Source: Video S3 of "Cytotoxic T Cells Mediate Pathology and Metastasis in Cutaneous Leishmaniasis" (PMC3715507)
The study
The authors examine what CD8+ T cells do in cutaneous leishmaniasis, using patient samples and mice infected in the ear with the intracellular parasite Leishmania braziliensis. Here Rag1-/- mice (no T or B cells of their own) were infected and given CD8+ T cells from eGFP-expressing mice.

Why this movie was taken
It is one of several live recordings of CD8+ T cells alongside other cells from the lesion. Six weeks after infection the ear was dissociated and the mixed cells were imaged live at 37°C and 5% CO2 on a spinning disk confocal microscope. Green is eGFP, marking the transferred CD8+ T cells; red is mCherry, made by the parasites, so a cell with red inside is infected. The grey image shows all cells, including unlabelled ones. Single panel; one image every 60 seconds; the printed clock (hours:minutes:seconds) runs from 00:00:00 to 01:03:04. No scale bar is visible in the frames seen. Cells can drift out of the field or focus.

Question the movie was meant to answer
How do a CD8+ T cell and an infected cell behave, each and together, over about an hour?

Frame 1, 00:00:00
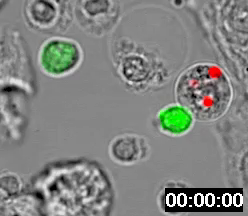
A CD8+ T cell from the lesion is already up against a parasitized host cell, so the movie opens on a possible killer-target pair before any outcome is visible. *Leishmania* lives as amastigotes in vacuoles inside phagocytes, mainly macrophages, and here mCherry marks at least two bright parasite bodies or clusters and one fainter one inside a large, round, granular cell, probably a macrophage. Its outline is smooth and continuous and its interior dense, so it appears intact.

In other systems, a CD8+ T cell that recognizes peptide on MHC class I tightens its contact, turns its secretory machinery toward the target and releases perforin and granzymes, and the target blebs, swells or lyses within minutes to hours. Killing the host cell need not kill the parasites. The recording tests whether this contact lasts and whether the infected cell then changes. One frame cannot show recognition or secretion, and touching could be chance in a dissociated suspension.

The touching T cell is compact, with a small protrusion on its far side that may be a trailing uropod. A second, dimmer eGFP+ T cell lies apart, touching no infected cell. A nearby cell without visible mCherry already carries a huge clear membrane balloon, suggesting lytic injury from an unseen cause, possibly dissociation.

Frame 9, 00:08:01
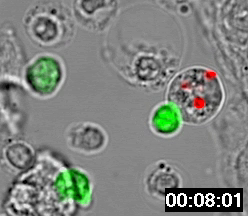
The CD8+ T cell holds its contact with the infected cell for the full eight minutes. The two shift together while the ballooned neighbour moves the other way, so they are probably adhering rather than touching by chance. The T cell keeps remodelling: it rounds up, briefly extends away from the target around 7 minutes, then has a bright lobe against the target's membrane by 8:01. This is probably actin-driven probing; whether a lytic synapse has formed cannot be seen. Because its first far-side protrusion vanished within a minute, it was more likely a transient extension than a stable uropod.

The infected cell shows no injury yet: its outline stays smooth, its size is steady and its parasites remain inside. Sustained contact has therefore not produced visible lysis.

A third CD8+ T cell is already on a large granular cell without visible mCherry when the two edge into view at 2:01, and it stays in view with it from 4:01. It looks flattened and folded against that cell, so CD8+ T cell contact is not limited to visibly infected cells.

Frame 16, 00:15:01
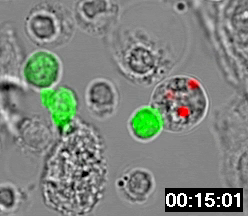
The CD8+ T cell keeps its grip on the infected cell through 15 minutes, drifting with it as one unit, which strengthens the case for real adhesion. The T cell is now rounder and mostly still. The infected cell remains smooth and holds its parasites, so there is still no visible killing.

The third CD8+ T cell behaves quite differently: it spreads along the granular cell's flank at 10:01, gathers at its upper end by 11:01, then stretches away toward the dim CD8+ T cell by 15:01, still tethered by a narrow rear. This looks like crawling and scanning, probably driven by actin at the front and myosin contraction behind, rather than a stable synapse. The granular cell stays intact.

A small unlabelled cell resting on that granular cell fails in the single minute between 10:01 and 11:01, turning pale, with vesicles and then a faint balloon around it. This suggests membrane rupture. The third CD8+ T cell was less than a cell diameter away, but no eGFP+ contact with it is visible beforehand; only at 14:01 does a short process reach toward the remains. The cause is therefore unknown.

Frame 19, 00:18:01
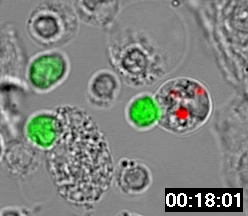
The third CD8+ T cell has not left the granular cell. Its stretch toward the dim CD8+ T cell was an excursion: it rounds up by 16:01, then moulds broadly along the granular cell's flank at 17:01 and draws back into a compact body still pressed there at 18:01. The tethered rear was probably an adhesion strong enough to pull it back. Cycles of actin-driven spreading and myosin contraction would explain this, and repeated scanning fits better than one stable synapse. The granular cell remains intact.

The first CD8+ T cell keeps hold of the infected cell while pushing out a tapered far-side process at 16:01 and 17:01, gone by 18:01. It stays motile without detaching. The pair appears to turn together, with the parasites and T cell swinging in the same direction, further support for firm adhesion.

The infected cell still shows no lysis. A smoother area near its far edge could be a nucleus or vacuole, and brief dimming of one parasite is probably focal drift.

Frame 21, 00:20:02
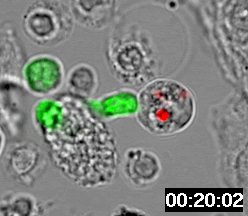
The first CD8+ T cell now bridges two host cells: it keeps one blunt end against the infected cell while extending a narrow process to the upper flank of the granular cell. It was still round at 19:01, so this took under a minute, a speed that fits actin-driven protrusion. Its earlier far-side extensions may have been similar probes that reached nothing.

The infected cell and granular cell also move closer together, while the ballooned neighbour shifts far less, and the small unlabelled cell between them is displaced. The T cell may have gripped both and contracted, drawing them together, although drift or movement by the third T cell could contribute. Touching the granular cell does not show that it presents parasite antigen.

The third CD8+ T cell becomes irregular and partly overlaps the granular cell, consistent with continued scanning. Both host cells remain intact; the infected cell's changing parasite pattern largely reverts by 20:02, so it suggests rotation or focus rather than parasite loss.

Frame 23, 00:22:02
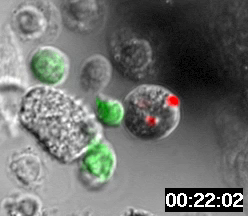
The third CD8+ T cell crawls across the granular cell: from the upper end it spreads thin along the flank by 21:02, then gathers into a compact body at the opposite end by 22:02, about two of its own diameters in two minutes. That speed fits amoeboid crawling, probably actin extension followed by myosin-driven contraction, and supports scanning over a fixed synapse. The granular cell stays whole but changes its tilt, perhaps turned by the T cell's traction.

The first CD8+ T cell withdraws its bridge by 21:02 and rounds up against the infected cell, then extends a shorter tapered process away from it by 22:02. It remains at the infected cell's edge, so this is repeated probing from a held position. The two host cells are not drawn closer as the bridge retracts, which weakens my earlier suggestion that it pulled them together.

The infected cell keeps a smooth outline and shows no lysis. Its parasite signals swap brightness as focus and illumination shift, so this is not evidence of parasite growth or death.

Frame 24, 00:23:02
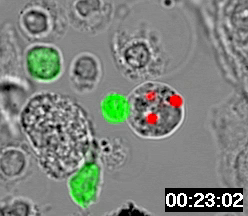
The third CD8+ T cell is polarizing and moving off the end of the granular cell. In one minute its body shifts by most of a cell diameter and becomes angular, while a narrow, faintly eGFP+ stalk still reaches back along that cell's flank. This looks like a crawling T cell dragging an adherent rear, probably with actin pushing the front and myosin contracting behind. Earlier stretches away from this cell were reversed, so it may not have left for good. The granular cell remains intact after this long scanning.

The first CD8+ T cell withdraws its tapered process and becomes nearly spherical, yet still touches the infected cell, and the pair shifts together. Its probing has paused without loss of adhesion; rounding alone does not show a lytic synapse.

The infected cell keeps a smooth, continuous outline, with no blebbing or swelling. Its third parasite signal becomes brighter as focus and illumination recover, so this is not evidence of parasite growth.

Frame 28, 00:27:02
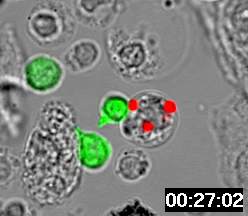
The infected cell may be showing its first sign of injury. By 27:02 its bright, tight edge has become a thin, pale outline with a clear rim in places beyond the granular cytoplasm, as if membrane were lifting away. Early CD8+ T cell-induced damage could do this, but so could rolling or a focus shift, and the parasites remain inside, so lysis is not established.

The first CD8+ T cell stays attached as it shifts around the target's edge. It rounds up at 25:02, becomes angular at 26:02 and then extends a tapered process away from the target. One parasite now lies directly beside the contact, more likely because the host cell rolled than because the T cell attracted it.

The third CD8+ T cell did not leave. It stretches beside the granular cell, rounds up, then presses a broad, flat face against it at 26:02 before extending a narrow process along it. The granular cell becomes elongated and indented, perhaps from traction or its own contractility, without visibly rupturing.

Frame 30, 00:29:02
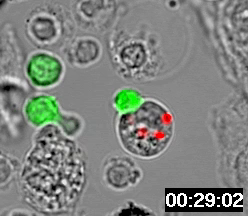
The infected cell has regained a tight, bright, continuous edge by 28:02 and keeps it at 29:02, so the pale rim I flagged as possible early injury was more likely rolling or a focus shift. Its mCherry bodies stay inside; the one beside the contact fades, probably turning out of the confocal plane rather than dying.

The first CD8+ T cell tightens its hold. It stretches over the target with a pointed tip along the membrane at 28:02, then gathers into a compact body whose broad, concave face fits the target's curve. Such a face could suit directed secretion, but polarized granules cannot be seen.

The third CD8+ T cell crawls back up the granular cell, following the process it had extended: it elongates along the flank, then rounds up on the narrowed tip. A dim eGFP+ knob trails on a neck, probably a uropod, though a bleb or an adherent fragment is possible. The granular cell deforms without visibly lysing.

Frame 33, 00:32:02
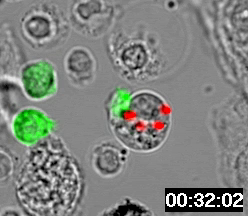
The first CD8+ T cell turns its grip into a much broader contact. It is a compact cap at 30:02, then by 31:02 has flattened over the infected cell's flank, and at 32:02 it lies as a thin, irregular sheet along that side. Actin-driven spreading on adhesive receptors would explain this, and it could enlarge a synapse, although secretion remains invisible.

The parasite beneath the contact brightens while the other three keep nearly the same arrangement, so the T cell may be pressing that region into the imaging plane; whole-cell rolling fits less well. Its overlap with eGFP at 31:02 probably means one cell lies above the other, not parasite transfer. The infected cell keeps its outline and parasites, without visible lysis.

The third CD8+ T cell's knob extends on a longer neck at 30:02, then is gone by 31:02, as the cell becomes angular. Rapid retraction is likely, making a uropod or bleb more plausible than an adherent fragment. It still holds the granular cell's tapered tip, and that cell remains whole.

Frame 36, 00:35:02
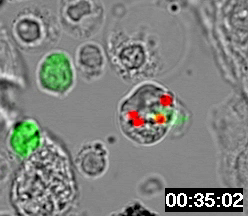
The first CD8+ T cell gives up its fixed position and crawls across the infected cell. It gathers into a compact body at 33:02, stretches into a thin, dim band over or under the target at 34:02, and reaches the opposite flank with a process beyond the edge by 35:02. The parasites keep roughly their arrangement, so the T cell moved relative to its target rather than riding on a rolling cell. The broad flattening I read as a possible synapse now looks more like part of this crawling. Entry into the target cannot be excluded, but stacking is simpler: eGFP overlap passes from one parasite to another.

The infected cell becomes angular, perhaps under traction, yet keeps its edge and parasites. A faint rounded veil around the T cell's process may be T cell membrane out of focus or an early target bleb, so lysis is not established.

The third CD8+ T cell sends a brief process along the granular cell at 33:02, then rounds up, still attached.

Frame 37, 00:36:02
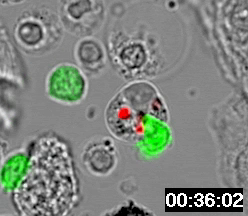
The first CD8+ T cell finishes its crossing by pulling itself together into a thick, bright body on the infected cell's flank, with a blunt wedge pointing inward beside a parasite. Myosin-driven contraction after the thin crawling phase would explain this. The wedge may be indenting the target or lying over it; the T cell's rear still projects beyond the host outline, so full entry is unlikely. The faint veil is gone, which favours out-of-focus T cell membrane over a target bleb.

The infected cell is rounder, with a continuous though thinner edge, and still holds its parasites. Its smooth area now looks well bounded and is probably the nucleus. One parasite has dimmed sharply and another is partly hidden, but a changed focal plane or rotation explains this better than parasite death. There is no clear lysis.

The third CD8+ T cell slides about one diameter down the granular cell's flank, whose freed tip becomes blunt, suggesting the T cell had been pulling it out. The dim CD8+ T cell shifts toward the infected cell without touching it.

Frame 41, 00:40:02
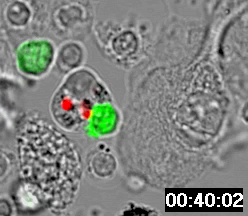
The first CD8+ T cell works like an anchored, restless cell: its inner face stays fixed beside the same parasite while its outer end sweeps about. That free end tapers at 37:02, broadens into a wedge at 38:02, stretches into a long process at 39:02 and is gone by 40:02. Adhesion probably holds one end while actin protrusion and myosin contraction drive the other. At 40:02 a bright rim runs around the compact T cell almost continuously with the host outline, so it may be indenting deeply or partly enfolded. The T cell's own edge could look the same, however.

The infected cell becomes slightly pear-shaped but keeps its edge, nucleus and parasites. There is still no visible lysis; the flickering parasite fits focus changes.

The third CD8+ T cell has probably rounded up out of focus by the granular cell, leaving a bright refractile body with little eGFP; death is possible but unproven. A huge, thin-edged cell suddenly arrives by 40:02, possibly pushing the pair aside and compressing the T cell's process.

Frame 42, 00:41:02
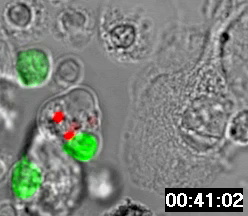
The first CD8+ T cell stays locked to the infected cell while that cell changes shape beneath it. The T cell has pulled in its ragged outer edge and is compact, with the same parasite at its inner face. A pale host-like rim now runs on past the T cell's outer flank, separated from it by a thin gap, which strengthens the case for partial enfolding, though stacking could still produce it.

The infected cell turns from pear-shaped to two-lobed: its probable nucleus bulges as a smooth dome beside a granular shoulder, and its edge is thinner. Cortical contraction, crowding against the granular cell it now meets, or early injury could explain this. Its parasites remain inside, and a faint one reappears near the edge, so there is no clear lysis.

The third CD8+ T cell is again bright with eGFP and elongated along the granular cell's flank, so my suggestion that it might have died was probably wrong. The granular cell is blurred and dark-edged, probably lifted or rounded out of focus.

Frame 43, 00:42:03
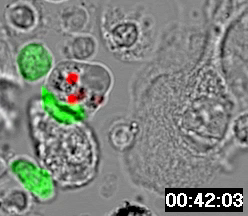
The first CD8+ T cell flattens in a minute from a compact body into a curved band wedged between the infected cell and the granular cell. It now lines much of the infected cell's underside, with a pointed tip at one end, while its convex face presses on the granular cell. Actin-driven spreading probably does this, with squeezing between the two hosts possibly helping. The host-like rim outside the T cell is gone, so the partial enfolding I favoured now looks less likely than overlap or a fold.

The infected cell shifts and turns slightly with the T cell still attached. It loses its two-lobed shape and regains a bright edge, arguing against progressive injury. It draws to a corner near the T cell's other end, perhaps under adhesive pull. Its parasites stay inside and there is no lysis.

That shift brings it up against the dim CD8+ T cell, which stays round, so this may be passive contact. The granular cell returns to focus intact, with the elongated third T cell still at its flank.

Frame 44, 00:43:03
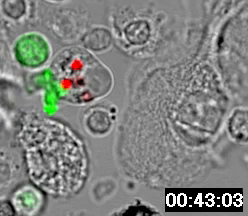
The first CD8+ T cell stops being a band pressed between the two host cells and becomes a branched, irregular body anchored to the infected cell. One blunt arm still points at the granular cell across a newly opened gap, a dim, thin lobe spreads outward beneath the round, dim CD8+ T cell, and its inner part still meets or overlaps the infected cell beside a parasite. The T cell held on to the infected cell as the hosts parted, so its adhesion there is probably stronger; actin is probably pushing out several fronts at once.

The infected cell turns slightly and narrows toward one side, but its visible edge is continuous and its parasites remain inside, so there is no clear lysis.

The granular cell's end nearest the parted T cell is now ragged and faint-edged, perhaps from ruffling, torn adhesions or early injury, though tilt could do this too. The third CD8+ T cell rounds up with weaker eGFP, as at 40:02, which it reversed within a minute, so this is probably focus rather than death.

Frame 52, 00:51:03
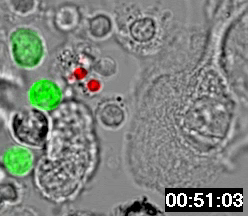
The infected cell has now lysed, after about 49 minutes of contact with the first CD8+ T cell. From 46:03 to 48:03 that T cell is compact, pressed beside a parasite, while its target keeps a continuous though slightly paler edge. At 49:03, with the T cell still attached, the membrane thins and lifts away from the shrinking probable nucleus as a swollen balloon. By 50:03 only a faint outline remains, and by 51:03 the nucleus lies among granular remnants. Swelling and collapse within three minutes suggest membrane rupture, plausibly by perforin and granzymes, but secretion is unseen. The dim CD8+ T cell also lay against the infected cell from 42:03 to 49:03, touching or nearly so; it stayed round, yet a contribution from it cannot be excluded.

The parasites survive the rupture as bright mCherry bodies clustered in the debris. They have not obviously burst, though fluorescence does not prove viability.

The first CD8+ T cell, tailed at 50:03, rounds up clear of the remains and touches the granular cell. That cell's ragged end has smoothed, so early injury was the wrong reading. The third CD8+ T cell regains eGFP and crawls along it, then lies round and apart by 51:03 as a dark unlabelled cell indents its flank.

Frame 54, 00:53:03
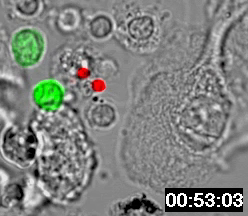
The lysed infected cell does not recover: it persists as a granule-filled ghost with a faint membrane outline, and a pale smooth sphere beside it fades toward an empty ring. The mCherry bodies stay compact among the debris after host rupture, with two still bright. This supports parasite persistence, though not proof of viability, and brightness changes here probably reflect focus.

The first CD8+ T cell remains round, smooth-edged and strongly eGFP+, so target lysis has not visibly harmed it. It rests at the granular cell's tip without spreading, so there is no sign yet of a second attack.

The third CD8+ T cell's separation was brief: by 52:03 it polarizes, pushing a thin process into the cleft between the dark cell and granular cell while a tail projects opposite. By 53:03 its eGFP is absent from the plane. It probably moved out of focus, as before, although rupture with loss of cytosolic eGFP is possible. The dark cell slides along the granular cell, which broadens and loses its notch without visibly lysing.

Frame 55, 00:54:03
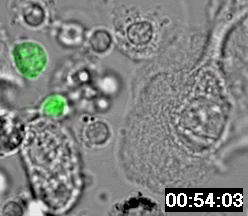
The first CD8+ T cell is probably ending its rounded pause and polarizing again. It sends a thin, faintly eGFP+ process across the granular cell's tip toward the dark cell, probably by actin-driven protrusion, although the strand could instead be a fibre from the dark cell. Its eGFP profile is smaller, with a bright knob on the side facing the debris. This could be a bleb, adhering debris or a change in height, and it does not show injury.

The lysed host's remains become blurred and highly refractile as both mCherry signals vanish together. The spread cell nearby stays sharp, so the debris has probably lifted out of the confocal plane; parasite rupture is possible but less likely, and survival cannot be judged here.

The granular cell narrows and elongates with a continuous edge, so it shows no lysis. The dark cell slides toward its upper end while other loose cells drift the opposite way, suggesting crawling or traction. The third CD8+ T cell remains unseen.

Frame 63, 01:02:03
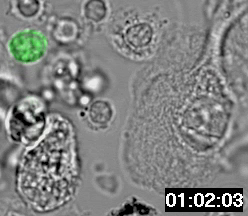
The first CD8+ T cell has survived its target's lysis and goes back to probing its neighbours. Its eGFP is lost from the plane at 55:03, but at 56:03 it is bright again and sends a thin process between the dark cell and the dim CD8+ T cell, up to that T cell's edge. It hugs the granular cell's tip at 57:03, elongates between that tip, the dark cell and the debris at 58:03, and by 01:01:03 trails a thin eGFP+ process along the dark cell's edge. Renewed actin-driven scanning is likely. Its eGFP fades and recovers twice, which fits height changes rather than rupture, so its disappearance at 01:02:03, leaving only a faint trace over the dark cell, probably means it crawled above or below that cell. The bright knob stays with the debris, so adhering debris now looks likelier than a bleb.

The mCherry returns in the debris, faintly at 55:03 and 58:03 and more strongly at 56:03, supporting focal loss over parasite rupture; viability remains unknown.

The dark cell wedges into the granular cell's flank, yet both stay whole: renewed contact has produced no second lysis. A refractile, faintly eGFP+ body at the granular cell's far end at 59:03 may be the third CD8+ T cell. The dim one stays round.

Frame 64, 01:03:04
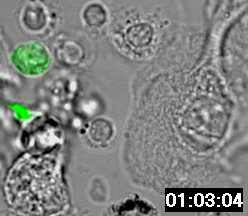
The first CD8+ T cell most likely comes back into view alive and migrating. A strongly eGFP+ cell now sits at the dark cell's outer edge, next to where only a faint trace lay a minute ago. This supports my reading that it had crawled above or below that cell rather than ruptured, although without continuous tracking it could be the third T cell. It is sharply polarized, with a thick body against the dark cell and a tapered end pointing away. That shape could be a front seeking new contacts or a trailing tail.

The dark cell swings from the granular cell's flank onto its end. Debris and loose cells shift together while the spread cell stays put, so drift explains part of this, with adhesion keeping the pair together. Neither cell visibly lyses. No mCherry shows in the blurred debris, leaving parasite fate unresolved.

The movie thus ends with one infected cell lysed after long contact and a T cell probably still scanning, which fits killing but does not show its mechanism.

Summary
In lesions, *L. braziliensis* survives inside phagocytes, and CD8+ T cells can recognize and kill such hosts, though killing the host need not kill the parasites. Here one eGFP+ CD8+ T cell already touches an mCherry+ infected cell at 00:00 and stays with it for about 49 minutes. It remains restless throughout, probing outward (22:02), flattening over the target (32:02), crossing to the opposite flank (33:02-36:02) and branching between hosts (43:03), probably by cycles of actin protrusion and myosin contraction. The infected cell changes shape but keeps its edge and parasites until 48:03. At 49:03 its thinned membrane balloons away from a shrinking probable nucleus, by 50:03 only a faint balloon is left, and by 51:03 the nucleus lies in granular debris with bright mCherry bodies. The T cell rounds up, detaches and later probes a dark unlabelled cell and the dim CD8+ T cell, probably ending polarized against the dark cell at 1:03:04. Another CD8+ T cell repeatedly scans a granular cell without visible mCherry, which does not lyse.

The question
The movie answers this partly. Together, the pair shows long, adherent but mobile contact, followed by abrupt lysis of the infected cell; 00:00 to 48:03 show contact with an intact target, and 49:03-51:03 show swelling and rupture. Afterwards the T cell stays intact and resumes probing other cells (56:03-1:01:03, probably 1:03:04). The timing fits CD8+ killing: other CTL-target pairs take from minutes to a few hours (PMC8410835), and in this mouse model CD8+ T cells lacking perforin do not cause pathology (PMC5325592). But perforin, granzymes and antigen recognition are invisible here, a small unlabelled cell ruptured (10:01-11:01) without visible T cell contact, and the dim CD8+ T cell also lay against the infected cell from 42:03 to 49:03. One pair cannot prove cause. The study's companion recordings show both outcomes: a mostly round T cell holds an infected cell for about an hour before it balloons and the T cell leaves, and another crawls over, leaves and revisits an infected cell for three hours without lysing it. This movie has no isolated infected cell for comparison, and the dim CD8+ T cell is a poor control for solitary behaviour. Parasite survival is unresolved.

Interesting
1. mCherry bodies stay compact in the debris after host rupture (51:03-53:03). Lysis might release viable parasites to infect new phagocytes; in other work, granzyme B release did not appear to control parasite growth (PMC4178373). I am confident they outlast the rupture, but not that they live; the later loss of signal is probably focal, since it returns at 56:03. Viability dyes, z-stacks and culture or reinfection assays would test this.

2. The T cell crosses its target about 13-16 minutes before the first swelling, instead of holding one fixed synapse. Killing may follow mobile contacts, or a late stable one: it is compact beside a parasite at 46:03-48:03. A second possibility is shared damage, since two CD8+ T cells touch the target in its last minutes and sublethal hits from several CTLs can add up in tumour cells (PMC8410835). The crossing is fairly certain; its link to killing is speculative. Imaging calcium, lytic granules and a membrane-integrity dye, with perforin-deficient T cells, would test it.

3. Prolonged scanning of the granular cell produces no lysis. It may lack antigen, resist killing or attract T cells by adhesion alone. The lack of visible lysis is clear; infection out of focus is possible. Three-dimensional imaging, MHC class I blockade and T cells of irrelevant specificity would separate these.

